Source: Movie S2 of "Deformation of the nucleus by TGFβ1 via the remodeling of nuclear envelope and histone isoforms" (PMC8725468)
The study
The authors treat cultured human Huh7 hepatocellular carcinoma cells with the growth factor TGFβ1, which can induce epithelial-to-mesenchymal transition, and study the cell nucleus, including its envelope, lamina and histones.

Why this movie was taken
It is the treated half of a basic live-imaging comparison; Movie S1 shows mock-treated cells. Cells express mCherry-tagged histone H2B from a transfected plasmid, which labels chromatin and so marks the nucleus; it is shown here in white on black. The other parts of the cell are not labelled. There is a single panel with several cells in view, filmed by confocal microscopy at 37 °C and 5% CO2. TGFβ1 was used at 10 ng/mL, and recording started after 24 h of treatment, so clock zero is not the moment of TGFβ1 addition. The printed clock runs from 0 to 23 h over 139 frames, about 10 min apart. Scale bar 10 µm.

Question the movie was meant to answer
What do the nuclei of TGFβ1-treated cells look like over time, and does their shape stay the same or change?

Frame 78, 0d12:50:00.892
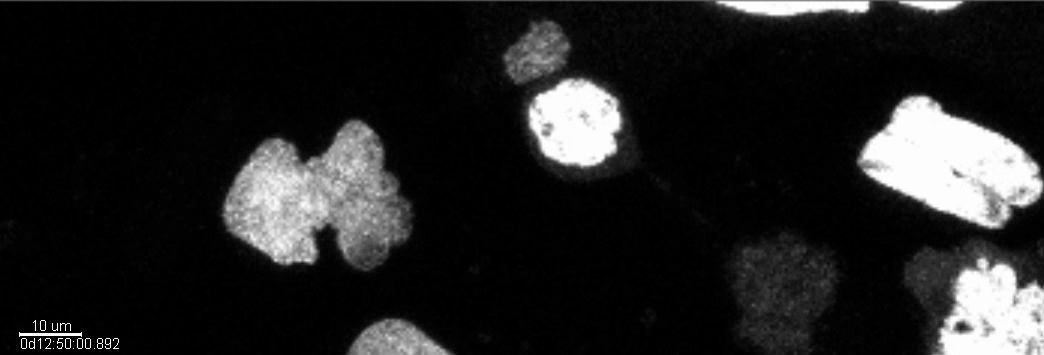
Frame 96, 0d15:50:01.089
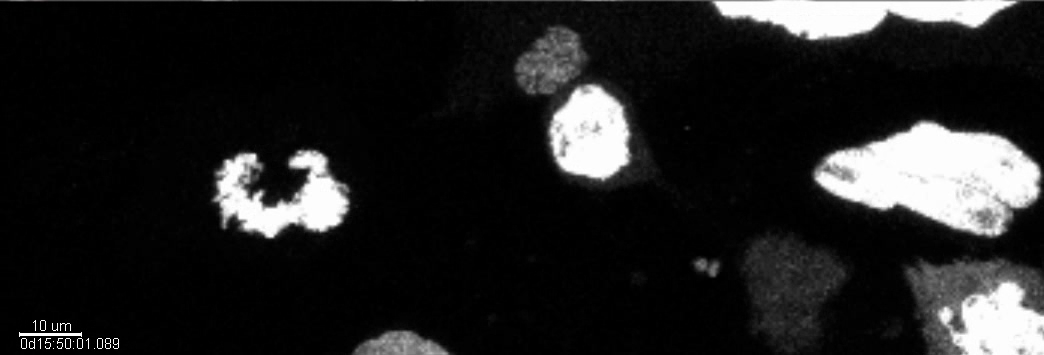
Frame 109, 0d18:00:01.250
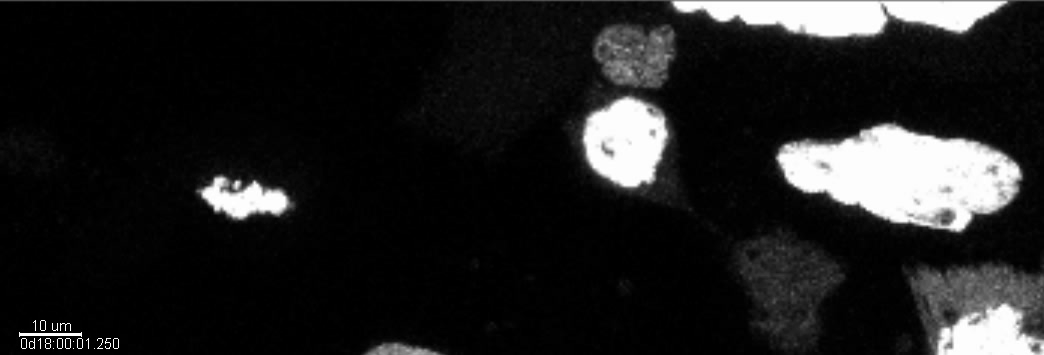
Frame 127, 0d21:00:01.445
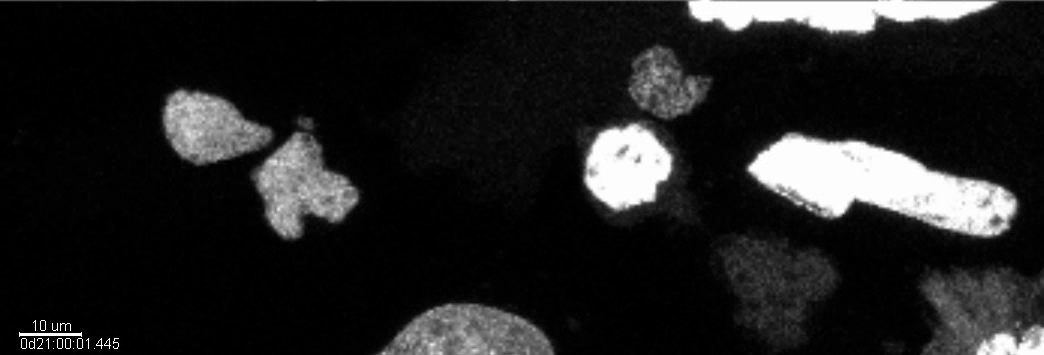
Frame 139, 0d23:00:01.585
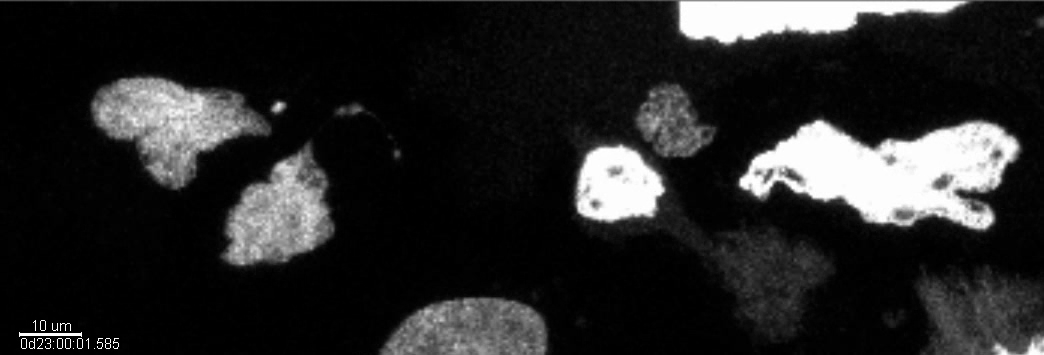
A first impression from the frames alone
A daughter nucleus recoils from anchored chromatin that thins into a very long strand. Frames: the tip is drawn into a neck by 21:40-22:00. The nuclear body then moves away by 22:20 and rounds, while the knob and a curved row of beads stay almost in place, and notes 9-10 report a faint strand across the widening gap. Inference: one end is held outside the nucleus while the body recoils or is pulled away, so chromatin or a thin nuclear tube is extended rather than cut. The beads could be nucleosome-dense clumps, an unstable thin tube breaking into pearls, or unincorporated H2B in a retraction fibre. These three predict different contents. A long beaded extranuclear H2B strand outside mitosis is not explained by the background.

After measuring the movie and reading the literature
Newborn nucleus leaves a stretched tether behind
In one of the two daughter nuclei from the one division followed here, in TGFβ1-treated liver cancer cells, the nucleus moved away from a small lump of labelled chromatin but a very faint strand still joined them, while a second thread ran on from the lump to a bright dot.

The event is real, but it is one case: 1 of 2 daughters from 1 division. The tests that would settle its nature (DNA, membrane, lamin and leakage labels, cutting, mock daughters) could not be run.

A TGFβ1-treated Huh7 cell enters mitosis near 15:40, holds a metaphase plate for about four hours with occasional loose H2B dots, and divides near 20:00. At 21:00 a small dim body already sits at the top of the lower daughter, and a dimmer lobe follows there. At 21:30 a dot appears beyond the lobe, and a thread between them becomes visible.

Two phases follow. First, the outer thread lengthens from about 5 to 11 µm while the lobe is still broadly joined to the nucleus; it then measures 8.5-9.9 µm. Second, the nucleus leaves. Over frames 134-139 its apex moves about 6 µm, while the knob's net movement is about 1 µm, with a 1.7 µm excursion. A faint strand spans the gap, reaching 6.8 µm. By median it exceeds all of about 200 background paths in 4 of 5 frames, and by weakest point in 5 of 5. An earlier version of this test failed in all five frames, probably because control paths met bright structures, which I did not verify.

So recoil and H2B continuity are supported. DNA continuity, anchoring and cause are untested. The outer dot jumped 2.9 µm between frames 133 and 134, which speaks against a firm anchor throughout. Beading is not supported, with 0-2 peaks. Knob signal fell 15% while nuclear signal rose, so stretching versus supply is undecided.

The knob looks older than the neck, and mitosis was slow. I favour a small bud or mis-segregated piece that remained tethered, at about even odds. Envelope rupture with herniation is the main rival and may act with it. A sister bridge is less likely because the thread points away from the sister. A retraction fibre with H2B debris remains possible.

No similar strand was seen in 0 of 5 other movies, but none follows daughters after telophase. Fig. 1D, made from this movie, does not show it. Figs 3 and 5 show envelope loss and chromatin outside lamin B. The nearest paper, PMC3206950, already shows buds on thin chromatin stalks in live cells. What remains new is one longer, stretching example after division.

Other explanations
None can be excluded without other labels.
1. Envelope rupture with chromatin herniation, as the paper describes for TGFβ1 (about 30%). FOR: the paper shows lamin loss, Hoechst material outside lamin B and mobile lamin B1-free lobes. AGAINST: no lamin or NLS label here; the body at frame 127 appears within about an hour of anaphase. May act together with the best explanation.
2. Remnant of a broken chromatin bridge between sisters (about 10%). FOR: soon after division; dots at both daughters. AGAINST: the thread runs away from the sister and no bridge was seen at frames 123-126. 10-min sampling and two poor frames could miss it.
3. Membrane tube or retraction fibre with H2B debris (about 8%). FOR: mostly still curved thread with a terminal dot; dim cytoplasmic haze in other cells. AGAINST: the knob is bright and was continuous with the nuclear lobe.
4. Artefact, or chance overlap in the gap strand (about 2%). FOR: faint, compressed video; failed first control test. AGAINST: knob and outer thread persist about 10 frames; weakest point above controls in 5 of 5.
Pearling of a tube is not testable with 0-2 peaks.

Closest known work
NEAREST: PMC3206950 (opened by keyword). Fixed and live COLO 320DM cells form lamin B1-negative buds joined to the nucleus by a thin chromatin stalk, coupled to membrane blebbing; extrachromosomal DNA left behind in mitosis also forms micronuclei. Same: small body on a thin chromatin stalk. Left as new: one example of a stalk lengthening to about 7 µm as the nucleus moves off, with a second outer thread, about 2 h after division.
PMC12341634 (opened by keyword): fixed migrating neurons with herniated chromatin streams, some narrow and several microns long. Differs: fixed, not post-mitotic.
PMC12583611 (opened by keyword): H2B and cGAS live imaging of chromatin leakage and fragmentation in channels. Differs: confinement; no tether in the passages read.
PMC2851613 (abstract only): micronuclei and nuclear buds from lagging chromatids or bridges in HeLa H2B-GFP.
PMC13160171 (abstract only): envelope-limited chromatin sheets, not strands.

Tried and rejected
Thin-ridge detector on six movies: it marked the knob and out-of-focus nuclei rather than the known thread, so its counts are unusable. Its hits in S4B, checked by eye, look like nuclear edges, a detector streak and a dim cell.
First path test: picked a wrong knob point in some frames, and the strand did not exceed the highest control in 0 of 5 late frames, that is, it lost in all five. Redone with fixed endpoints and controls kept in the dark area; I report both.
A cross-strand profile and a saturation check were sent but did not run. Bleaching was not corrected. Stretching versus new supply therefore stays undecided. Regular bead spacing: not supported.

